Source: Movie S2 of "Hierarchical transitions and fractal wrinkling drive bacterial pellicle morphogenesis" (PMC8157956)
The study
The authors grow pellicles, communities of bacterial cells and extracellular matrix that form at a fluid-fluid interface, from Vibrio cholerae, and film how their shape develops from different starting cell densities.

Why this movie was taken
It is the basic time course for one starting density (inoculum OD600 = 0.01). The strain is a rugose V. cholerae (vpvC W240R), which forms robust pellicles. Cells were put in LB medium in a well of a 12-well plate, covered with a thin layer of sterile mineral oil, and kept at room temperature (20 to 22 °C). The pellicle forms where medium and oil meet and is seen from above. There is a single panel and no fluorescent marker is described for it. Images come from a custom stereo microscope (2x objective); each frame merges a vertical stack into one in-focus image, so height is not shown directly. The printed clock runs from 06:20 h to 50:00 h, about 20 min per frame. Scale bar 500 µm.

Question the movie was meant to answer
How does the appearance and surface shape of the pellicle change over time, and when?

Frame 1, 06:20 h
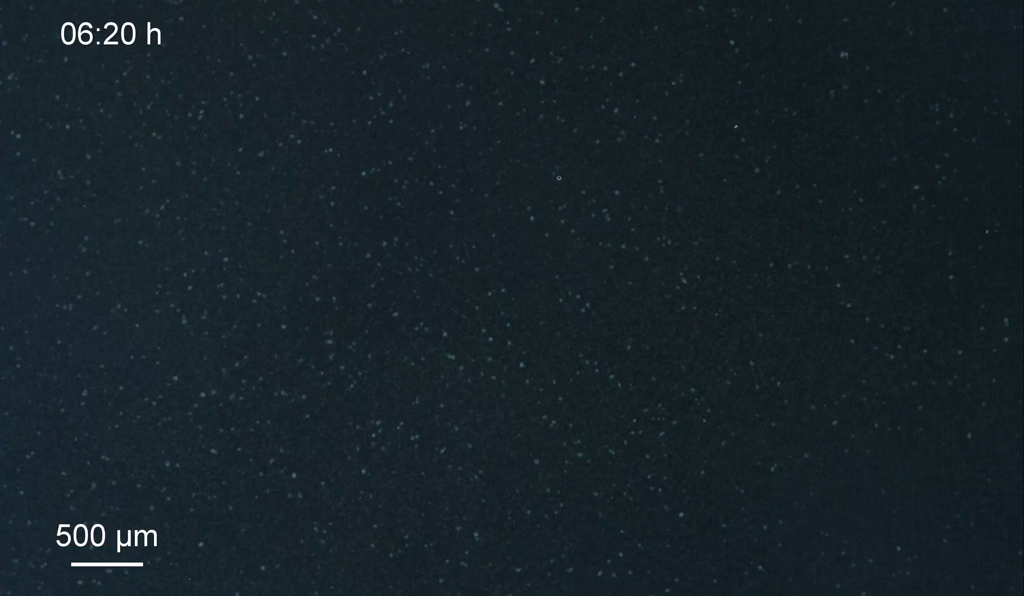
The system is a film of *Vibrio cholerae* growing where LB medium meets mineral oil. The rugose strain carries a mutation in VpvC, a diguanylate cyclase. In other work this mutation raises cyclic-di-GMP, which turns on *Vibrio* polysaccharide (VPS) and the matrix proteins RbmA, RbmC and Bap1. RbmA links sister cells and binds VPS, while RbmC and Bap1 encase cell clusters, change surface wettability and redundantly keep the pellicle attached to the interface (PMC9561665). Cells at the interface probably also gain better access to oxygen diffusing through the thin oil. Growing cells and matrix should first fill the interface. A continuous elastic film that keeps expanding inside a confined well could then build up compression and buckle, and the movie tests whether and when its surface changes shape.

At 06:20 h the community is still a scattered population rather than a film. About 800 separate specks, most 20 to 30 µm across, are spread over the interface with dark, open medium between them. A *V. cholerae* cell is only a few micrometres long, so the specks are probably matrix-bound clusters, grown from founder cells or gathered by aggregation; one frame cannot separate these. No connected sheet or wrinkle is visible, so there is no sign yet of stress carried across the interface.

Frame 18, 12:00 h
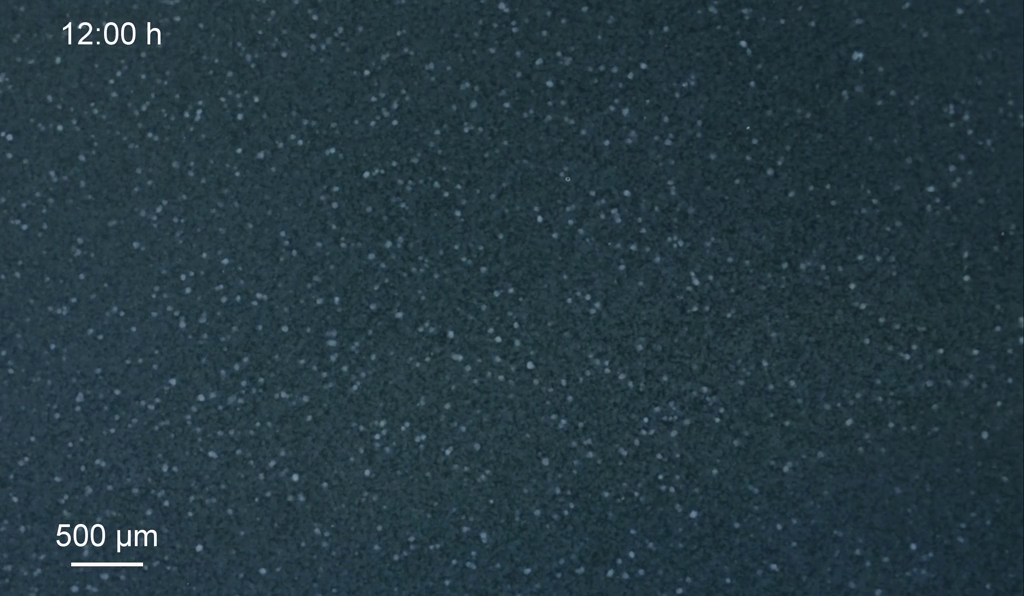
The population is filling in the interface around its original clusters, so the film is probably starting to form, but it is not yet deforming out of its plane. The dark space between clusters brightens at a nearly steady pace through 12:00 h and gains a fine, mottled grain. In other work with this strain, a second layer of microcolonies fills the interface around the first ones (PMC9561665), and the grain may be such a layer. Swimming cells making the medium below turbid would add to the haze, and a top view cannot separate the two.

Most clusters keep the same neighbours and become larger and brighter, with no obvious merging. This favours growth in place over continuing aggregation for this interval, although how they first formed stays open. From about 08:00 h the whole arrangement also spreads by about 2% along one axis, with almost no change across it. Cells and matrix growing between the clusters could push them apart, but slow flow of the interface would carry them too. No ridges or folds appear, so any compression from growth is still too small, or the film too weakly connected, to wrinkle the surface visibly.

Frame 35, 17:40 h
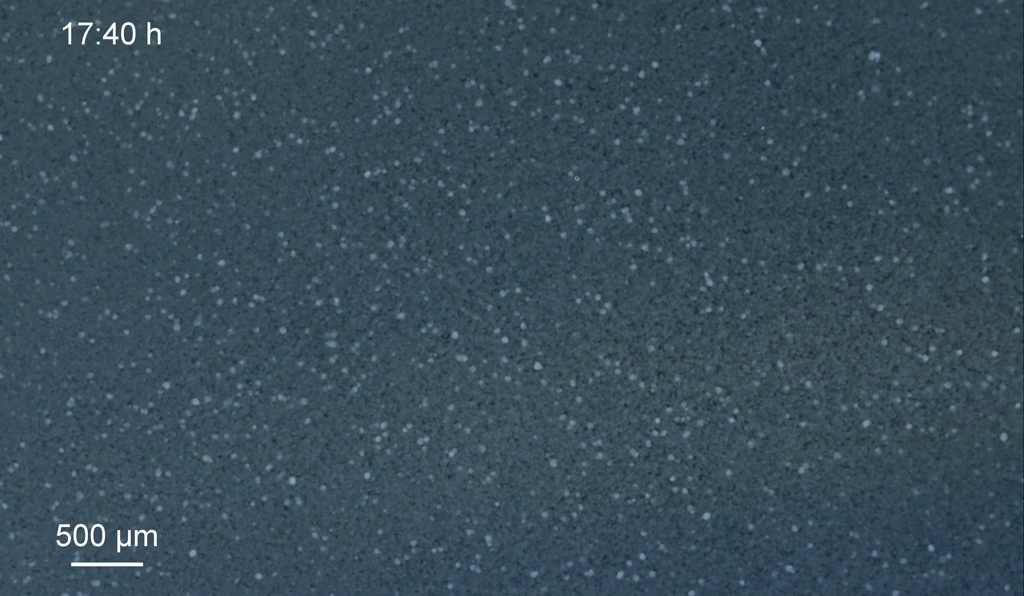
The population is still thickening at the interface and is moving increasingly like a connected layer, but it remains unwrinkled. The material between clusters brightens gradually, with no lasting step, and the clusters stand out less from it. This fits cells and matrix accumulating between them, though turbidity below could still contribute. Small dark gaps persist, so coverage may be incomplete or uneven in thickness.

The clusters keep their neighbours while spreading further along the same axis: widely separated clusters gain about 3% in distance, against less than 1% across that axis. The rate roughly triples during the interval, from about 0.1% to 0.3% every 20 minutes. Uniform drift of the dish or a change of focus would not produce this pattern. A growing film pushing its parts outward would probably speed up in this way, but slow flow of the interface or a shifting meniscus could also carry the clusters. The coherent motion is therefore compatible with a matrix network without proving one. Without ridges or folds, there is no visible sign that growth is yet meeting enough resistance to buckle the film.

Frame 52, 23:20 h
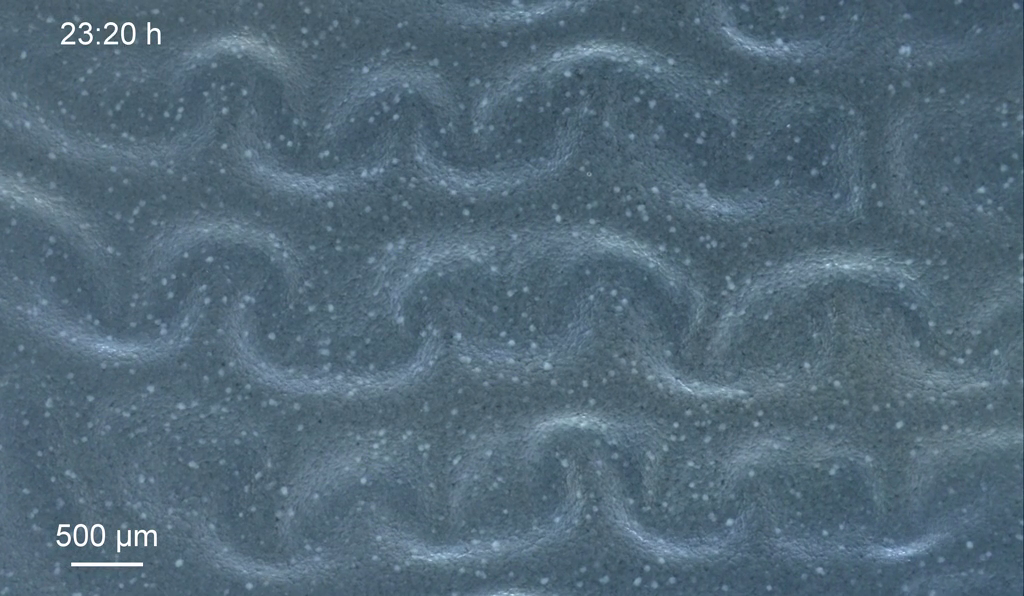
The pellicle has become a continuous elastic sheet that buckles, first in one direction and then in a second. It stays flat through 20:20 h. Faint, nearly parallel bands about 0.6 mm apart start to show at 20:40 to 21:00 h and are clear by 21:20 h, which suggests compression across them. By 22:00 h they have bent into rows of arches, with bends roughly 1 to 1.4 mm apart, implying compression along the bands too. From 22:20 h the arches hold their places and mainly sharpen, so the folds are probably steepening, although height is not shown directly.

Before the bands appear, clusters spread faster than ever, by nearly 5% along the later band direction and under 2% across it. Spreading across the bands slows as they form, as expected if folds take up that length, while spreading along them continues. The arches therefore probably need film area to grow faster than this motion carries it away.

Cells dividing and secreting matrix probably keep enlarging the sheet against the well walls until bending costs less than further in-plane compression. The abrupt onset after hours of thickening fits such a threshold. Clusters largely keep their neighbours as folds form among them, favouring deformation of a solid film over cells gathering into ridges. Growth as the source of compression remains an inference.

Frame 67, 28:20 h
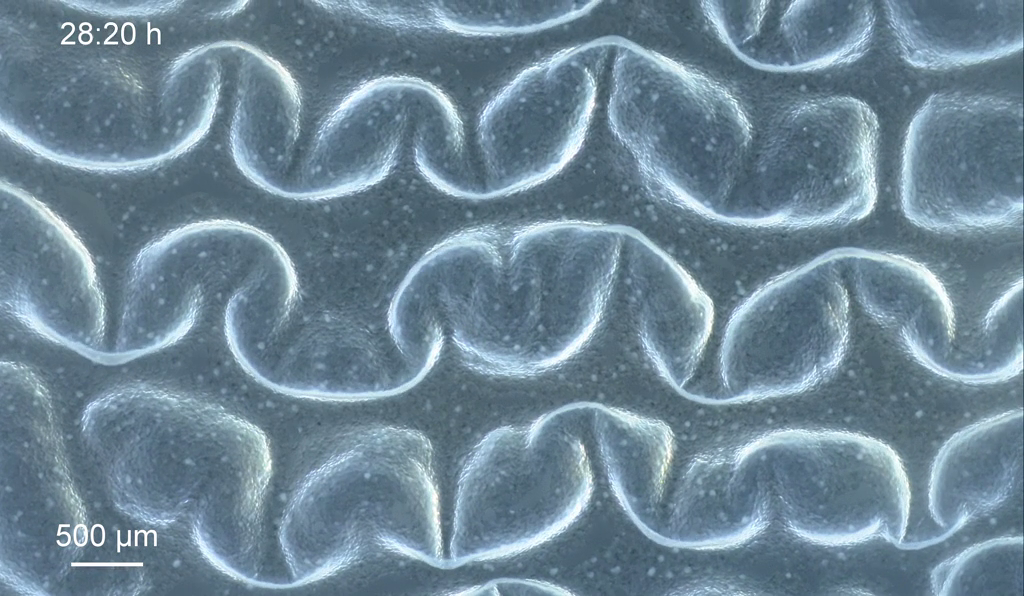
The pellicle is now deepening the folds it already has rather than laying out a new pattern. The arches and their rows stay in place, with almost unchanged spacing, while their broad, hazy flanks tighten into narrow, bright rims by 28:20 h. Continued growth and matrix secretion are probably creating more sheet area than the interface can hold flat, and the existing bends absorb it by rising or sinking. Steeper slopes would scatter more light at the rims, though local thickening could add to this and height is not shown directly.

Bending is also becoming concentrated. From about 25:00 h, dark creases sharpen where neighbouring bends meet and under some arch crests, dividing several broad arches into closed, pocket-like lobes. From about 27:40 h the rim at one arch crest begins to split into two fine lines, perhaps because the fold wall there has become vertical and started to lean over. Meanwhile the strips between rows stay smooth, with clusters still embedded in them. Other compressed thin films localise bending similarly as compression rises. The gradual, hours-long sharpening fits ongoing growth-driven compression, and no tear is visible, so the matrix apparently withstands this curvature.

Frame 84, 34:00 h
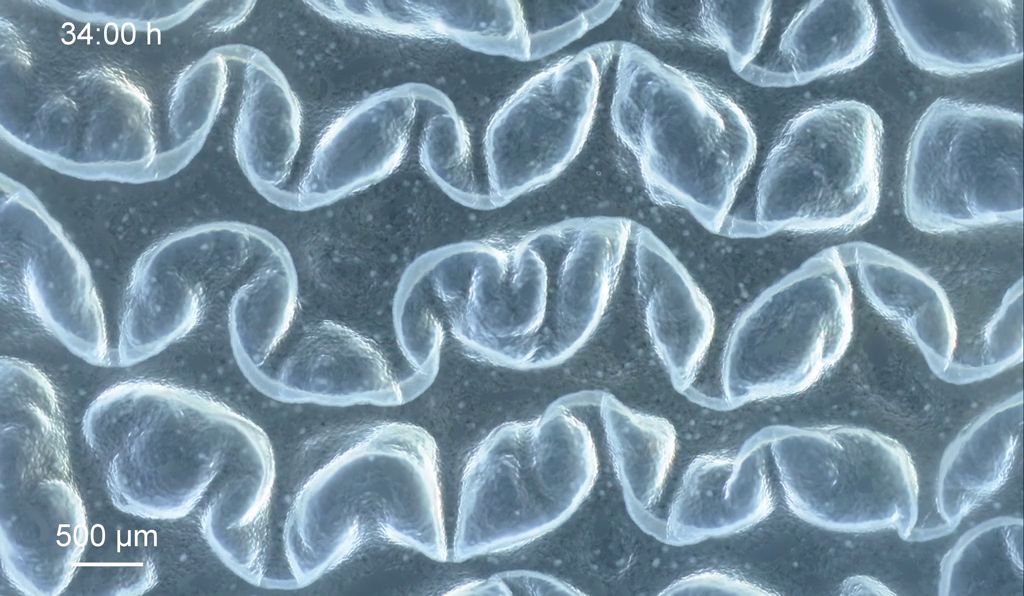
The pellicle keeps its established arches but is adding smaller folds inside them, so its relief is becoming hierarchical. Several pockets that were smooth or only faintly bent at 28:20 h develop crisp inner lobes, a few hundred micrometres across, that sharpen gradually to 34:00 h. Probably the sheet keeps gaining area while its main folds are locked in place, so the excess is taken up by finer bending within them. In other work with this strain, this finer folding requires RbmA, whereas the first wrinkles and ridges form without it (PMC9561665). The strips between rows stay mostly smooth, but a faint oval relief begins to show in one of them from about 33:00 h.

Most rims broaden into pale ribbons with two distinct edges between about 28:40 and 31:00 h, reaching roughly 100 to 140 µm wide by 34:00 h. At several rims a single bright line splits into two edges that move apart, as expected if a steep wall passes vertical and overhangs; pressed-together surfaces or local thickening could contribute. Fine lines cross some ribbons where creases meet them, which could be creases extending into the rim. No opening gap appears, so the matrix still seems to hold. The original clusters fade inside the pockets, probably masked by new cells and matrix, but remain visible in the strips.

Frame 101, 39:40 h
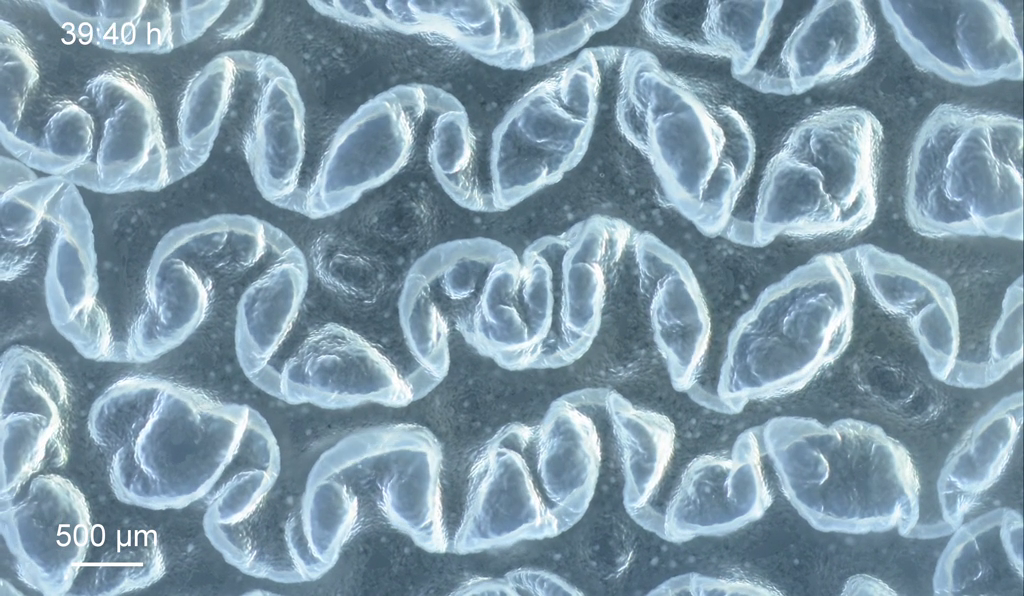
The pellicle is still gaining more area than its folds can hold, and buckling is now spreading into regions that had stayed mostly flat. At least three shallow, ring-like swellings, roughly half a millimetre across, develop in the strips between rows. The faint oval already present at 34:00 h sharpens most quickly from about 37:00 h and gains an inner ring by 39:40 h, while a neighbouring swelling and one farther along the film sharpen more slowly. Compression has probably risen locally enough to buckle these strips too, although gas or fluid pushing on the film could also raise a blister.

Within the pockets, soft inner bends become crisp creases that divide them into smaller lobes. The pale ribbons widen gradually to roughly 150 to 200 µm and some edges become scalloped, consistent with steep walls lengthening or leaning over, though thickening could contribute. At one edge of the field, a fold shifts and its ribbon meets the neighbouring row. The main arches otherwise persist and no gap opens, so the matrix apparently still holds the sheet together.

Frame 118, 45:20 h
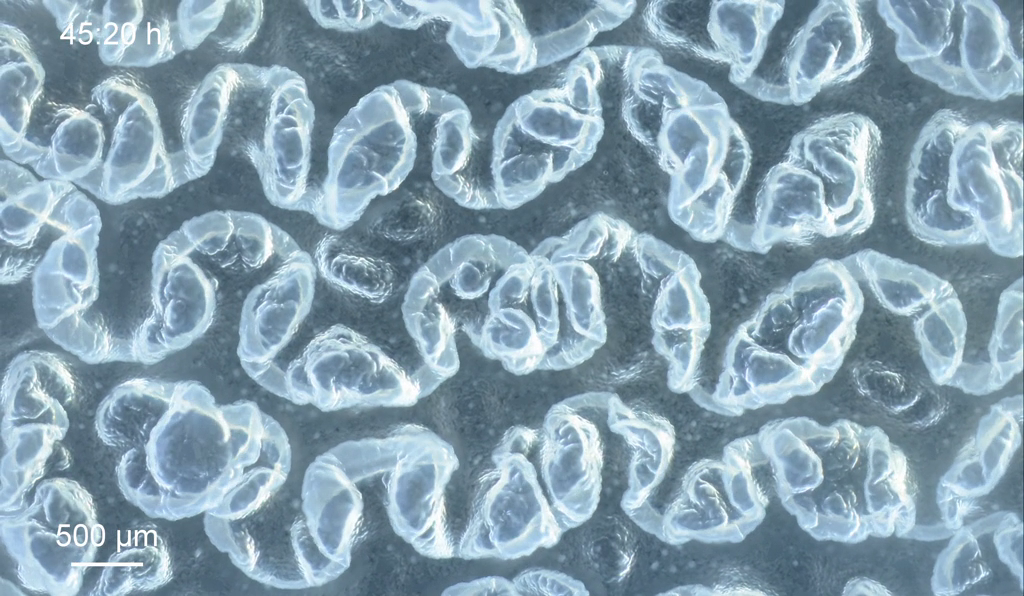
The pellicle keeps taking up new area through secondary buckling and folding over, while its main arches stay almost in place. The change is gradual. From about 41:40 h, creases sharpen across several pockets from rim to rim, and inner lobes split into smaller ones. The pale ribbons, now about 200 µm wide in places, become kinked and scalloped, which suggests compression along the folds as well as across them. In some pockets, a ribbon advances over the interior and narrows it, most clearly after 42:20 h. This favours walls leaning over or sheet surfaces overlapping, rather than thickening alone.

In the strips between rows, the ring-like swellings sharpen, and one becomes an elongated, internally creased fold about 500 µm long. That fits compression better than a gas blister, which would probably stay smoothly domed. Much of the strips remains smooth, so stress relief is still uneven. Cells and matrix are probably still being added, and no tear is visible.

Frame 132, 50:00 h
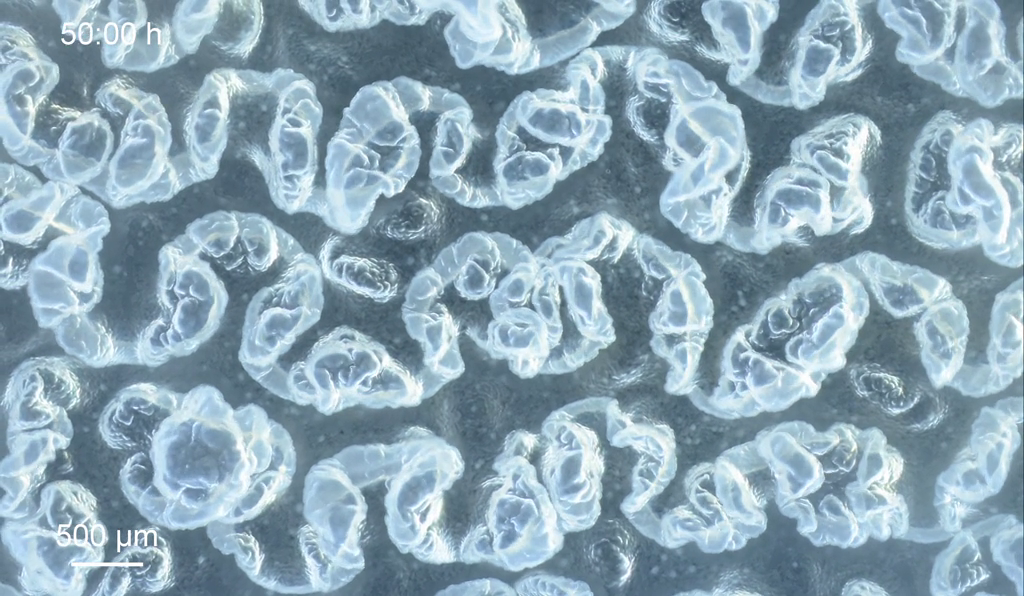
The pellicle is still adding area at 50:00 h, and its folds absorb it by crumpling at ever finer scales while the main arches stay almost in place. The clearest case is a large round lobe whose centre was nearly smooth at 45:20 h. Its rim, already bulging over neighbouring lobes by then, spreads further and becomes scalloped as short creases run inward across its surface. A rim growing longer than its base can accommodate would ruffle this way, probably because cells and matrix keep enlarging the sheet; local differences in growth or thickness could also contribute.

Elsewhere, ribbons gain fine cross-creases and lobed edges, and several pockets narrow or subdivide, supporting the overlap reading. The strips between rows remain largely smooth, although their swellings sharpen and one gains inner creases, so excess area still goes mostly into existing folds. A focal stack of this same field, taken by the authors at a similar late stage, brings the strips into focus at one depth and the folds roughly 0.3 to 0.45 mm away, all to the same side, which confirms strong relief; it does not tell whether they rise into the oil or sink into the medium. No tear or flattening is visible: the matrix apparently holds. The reshaping is slower than at 25:00 to 28:00 h but has not stopped by the movie's end.

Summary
*Vibrio cholerae* cells and their matrix build an elastic film where medium meets oil. Continued growth inside a confined well probably compresses the film until it buckles. At 06:20 h the community is scattered clusters. The space between them fills in and brightens steadily to about 20:00 h, while the clusters keep their neighbours but spread apart along one axis at a rising pace. After hours without visible relief, parallel bands appear at about 21:00 h, and these bend into rows of arches by 22:00 h.

The film then keeps this layout and takes up further area within it. Arches sharpen and crease by 28:20 h, rims split into ribbons mostly between 28:00 and 31:00 h, and inner lobes form by 34:00 h. Some flat strips buckle, faintly from about 33:00 h and clearly by 37:00 h. Ribbons then lean over or overlap, and by 50:00 h many folds are crumpled at fine scale. No tear is visible, so the matrix apparently holds. Growth as the source of compression, and the matrix components involved, are inferences; in other work with this strain, RbmA is needed for the fine folding, and RbmC or Bap1 for staying attached to the interface (PMC9561665).

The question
The pellicle passes from scattered clusters to a flat film, then to parallel bands, rows of arches, and folds within folds. Visible buckling begins between 20:40 and 21:20 h, and the second direction of bending follows within about an hour. Later changes are gradual, fastest before about 30:00 h, and continue more slowly to 50:00 h without stopping.

The movie answers clearly for appearance and timing in this field: compare 17:40, 21:20, 22:20, 28:20, 39:40 and 50:00 h. It answers only partly for surface shape, because merged focus hides height. The authors' focal stack of the same field shows folds standing roughly 0.3 to 0.45 mm away from the strips at a late stage, but when that height developed, which way the folds point, their overhang and the film's thickness remain inferred. One field at one inoculum also cannot show how reproducible the times are or what sets them.

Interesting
1. The film seems to choose its fold direction early. Before buckling, clusters spread about 10% along one axis but only about 2% across it, and the first bands run along the axis of spreading. Growth may have been freer that way, leaving compression across it; interfacial flow is an alternative. In the authors' whole-well movie at a higher inoculum, many first wrinkles run roughly parallel to the wall, so distance and direction to the wall may matter. Confidence is moderate for the link, low for its cause. Track clusters across whole wells of different shapes, with tracer beads in cell-free controls.

2. Much of the strips between rows stays smooth to 50:00 h while neighbouring folds crumple. Folds may relieve nearby stress, or cells there may grow faster. The contrast is clear but its cause is uncertain. Map growth with a reporter and thickness by optical sectioning, and cut the strips to measure residual stress.

3. Founder clusters remain visible in the film after it buckles, but folds span many clusters, so sheet mechanics rather than cluster positions may set the spacing here. In the authors' movie at a tenfold lower inoculum, clusters are larger and the first creases are short lines among them that later join into ridges, so cluster positions may matter more when clusters are few and large. Confidence is moderate. Test intermediate inocula, ask whether creases start at cluster borders more often than chance, and measure film stiffness alongside fold spacing in *rbmA* and *rbmC bap1* mutants.

